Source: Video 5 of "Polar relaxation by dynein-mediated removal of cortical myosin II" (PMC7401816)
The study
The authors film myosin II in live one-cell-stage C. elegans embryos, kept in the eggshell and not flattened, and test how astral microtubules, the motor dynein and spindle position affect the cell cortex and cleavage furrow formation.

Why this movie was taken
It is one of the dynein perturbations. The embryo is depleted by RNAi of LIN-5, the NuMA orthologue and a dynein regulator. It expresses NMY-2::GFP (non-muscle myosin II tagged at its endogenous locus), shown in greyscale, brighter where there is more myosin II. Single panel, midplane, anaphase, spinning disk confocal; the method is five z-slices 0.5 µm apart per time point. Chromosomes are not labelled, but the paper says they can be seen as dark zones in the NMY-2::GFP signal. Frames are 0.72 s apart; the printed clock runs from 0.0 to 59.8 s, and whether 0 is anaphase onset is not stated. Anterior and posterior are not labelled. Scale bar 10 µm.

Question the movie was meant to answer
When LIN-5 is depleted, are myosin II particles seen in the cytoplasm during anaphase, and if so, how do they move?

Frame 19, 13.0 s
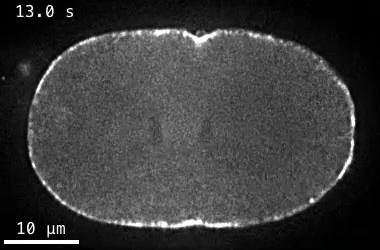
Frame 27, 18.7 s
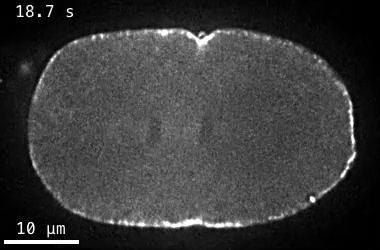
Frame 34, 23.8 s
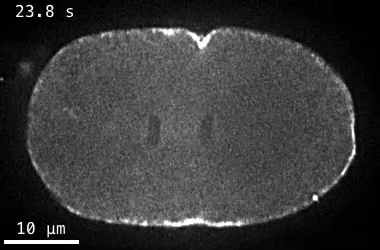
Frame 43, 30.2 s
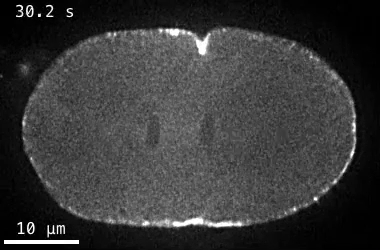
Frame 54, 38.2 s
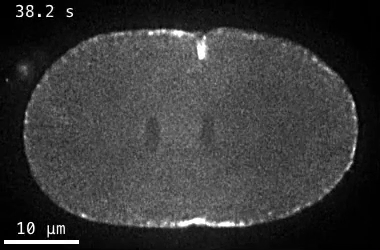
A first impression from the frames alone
Each pole changes shape about when it loses myosin, one after the other. Seen: the pole nearer the spindle clears by about 24 s and then pushes out about 0.7 µm by 29-30 s. The far pole, still capped with NMY-2, stays flat or slightly dented until about 28 s. It then rounds and extends about 0.3-0.6 µm at 30-38 s as its cap breaks into puncta and the first bulge partly relaxes. Inference: furrowing raises cytoplasmic pressure, and whichever pole has just lost contractility yields, so pole shape could report local cortical tension. If cortical dynein normally makes both poles relax together, LIN-5 loss could expose this alternation. Uneven spindle position alone could also explain it.

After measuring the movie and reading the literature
Worm egg's front end swells after losing myosin
In one dividing worm egg lacking LIN-5, the front end loses its myosin and several seconds later swells by about half a micrometre, but the back end, which loses its myosin later, shows no such link.

The rule proposed, that each end of the egg bulges as it loses myosin, fails at one of the two ends. What cannot be tested here is cause: there is one lin-5 embryo, one plane, no membrane marker and no cut.

The outline changes themselves are real. The anterior end loses half its myosin by 15 s, draws in 0.2 µm, and pushes out from 22 s to a peak of +0.60 µm at 33 s. The opposite edge stays put, and a dimming rim would bias the contour inward. The posterior end loses half its cap only at 33 s. Its upper part is dented, swings out 0.54 µm by 35 s and sinks back, but its centre had already moved out 0.15 µm by 20 s with most of the cap present.

I divided each end into nine bands. At the anterior end myosin loss preceded the outward peak in 9 of 9 bands, though by 14 to 30 s, and earlier loss went with earlier bulging (rho 0.83). Pairing each band with another band's myosin weakens the match (p 0.001), and 0 of 61 time shifts did as well. Yet at zero lag the sign reverses: the cortex moves inward while losing myosin. At the posterior end r is 0.03, and 60 of 61 shifts did as well.

In other movies, control Video 3's anterior end shows a local match at a much shorter lag, where 3 of 52 shifts did as well and band order does not agree. It later flattens inward as myosin falls. Two control posterior ends give weak nominal matches, the dhc-1 posterior none, and 0 of 2 metaphase ends in Video 1 do. Eight poles were tried, so the small p values carry less weight.

Local yielding is therefore plausible at this anterior end, and rocking in the shell or furrow-driven pressure remain open. The idea that dynein normally relaxes both ends together is wrong: the paper reports controls losing posterior myosin from about 40 s and anterior from about 100 s. Here the anterior end goes first, as expected from the posterior excess and reversed flow it reports for gpr-1/2.

Fig. 2B prints the shift of this apparent same embryo without comment in the text I read. Methods and Discussion were read only in passages. The nearest opened paper, PMC6063732, has polar cortex expanding under ring tension. What remains new is the band timing at a single pole.

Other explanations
(1) Aligned but unrelated trends. For the posterior pole, about 65%; nothing separates the pair from chance. For the anterior pole, about 25%: band-shuffle and time-shift tests count against it, one embryo and repeated testing for it.
(2) Rocking, rotation or out-of-plane movement, helped by the one-sided furrow. For: the bulge moves from upper to lower anterior rim. Against: the opposite edge does not move with it. About 20%; single plane cannot exclude it.
(3) Furrow pressure or geometry alone. For: furrow tip deepens steadily. Against: anterior moves first and region by region. About 20%.
(4) Spindle nearer the anterior cortex. For: chromosomes look nearer that pole by eye (offset not measured). Against: the paper's gpr-1/2 group shows the posterior excess. About 15%; not tested here.
(5) Drift, threshold or display artefact: under 5%.
Causes can combine, so these do not sum to one.

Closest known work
Nearest outside paper: PMC6063732 (opened, passages): C. elegans polar cortex expands under ring tension, and it cites polar blebs in vertebrate and Drosophila cells as tension release (Hickson 2006, Sedzinski 2011, not opened). Same: polar cortex yielding during furrowing. Differs: the poles themselves could not be imaged, no lin-5. PMC7401816 (source, opened): same myosin asymmetry in gpr-1/2; pole shape not found. PMC3281004 (opened, passages): outline and stiffness fits, poles stay stiff; no myosin timing. PMC9799973 (opened with search terms, no match; otherwise abstract): posterior ECT-2 depletion in polar relaxation. Left as new: band-by-band timing of myosin loss and outward motion at one lin-5 anterior pole.

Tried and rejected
Rule for both poles: failed at the posterior. A fixed 9-10 s delay: dropped; band lags were 7.9-14.4 s by velocity and 14-30 s from half-loss to peak, and Video 3 differs. Low NMY-2 level predicting displacement: anterior r 0.73 (p 0.003), posterior r 0.12 (p 0.41); low level predicting velocity failed at both poles (p 0.33, 0.94). Detrended anterior level correlation is negative at zero lag (-0.37) and +0.62 at 10.8 s. Video 4 posterior level-velocity was nominal (p 0.043) but displacement had the opposite sign. See-saw between poles: high-pass r -0.09 and +0.45, no antiphase. Whole-pole circle curvature was noisy. 'Dynein makes both poles relax together': contradicted by Fig. 5 text. Furrow edge by threshold failed, so bright-tip depth was used. External spot as fiducial was unreliable. Polar NMY-2 in a check was spoiled by an outlier ray.

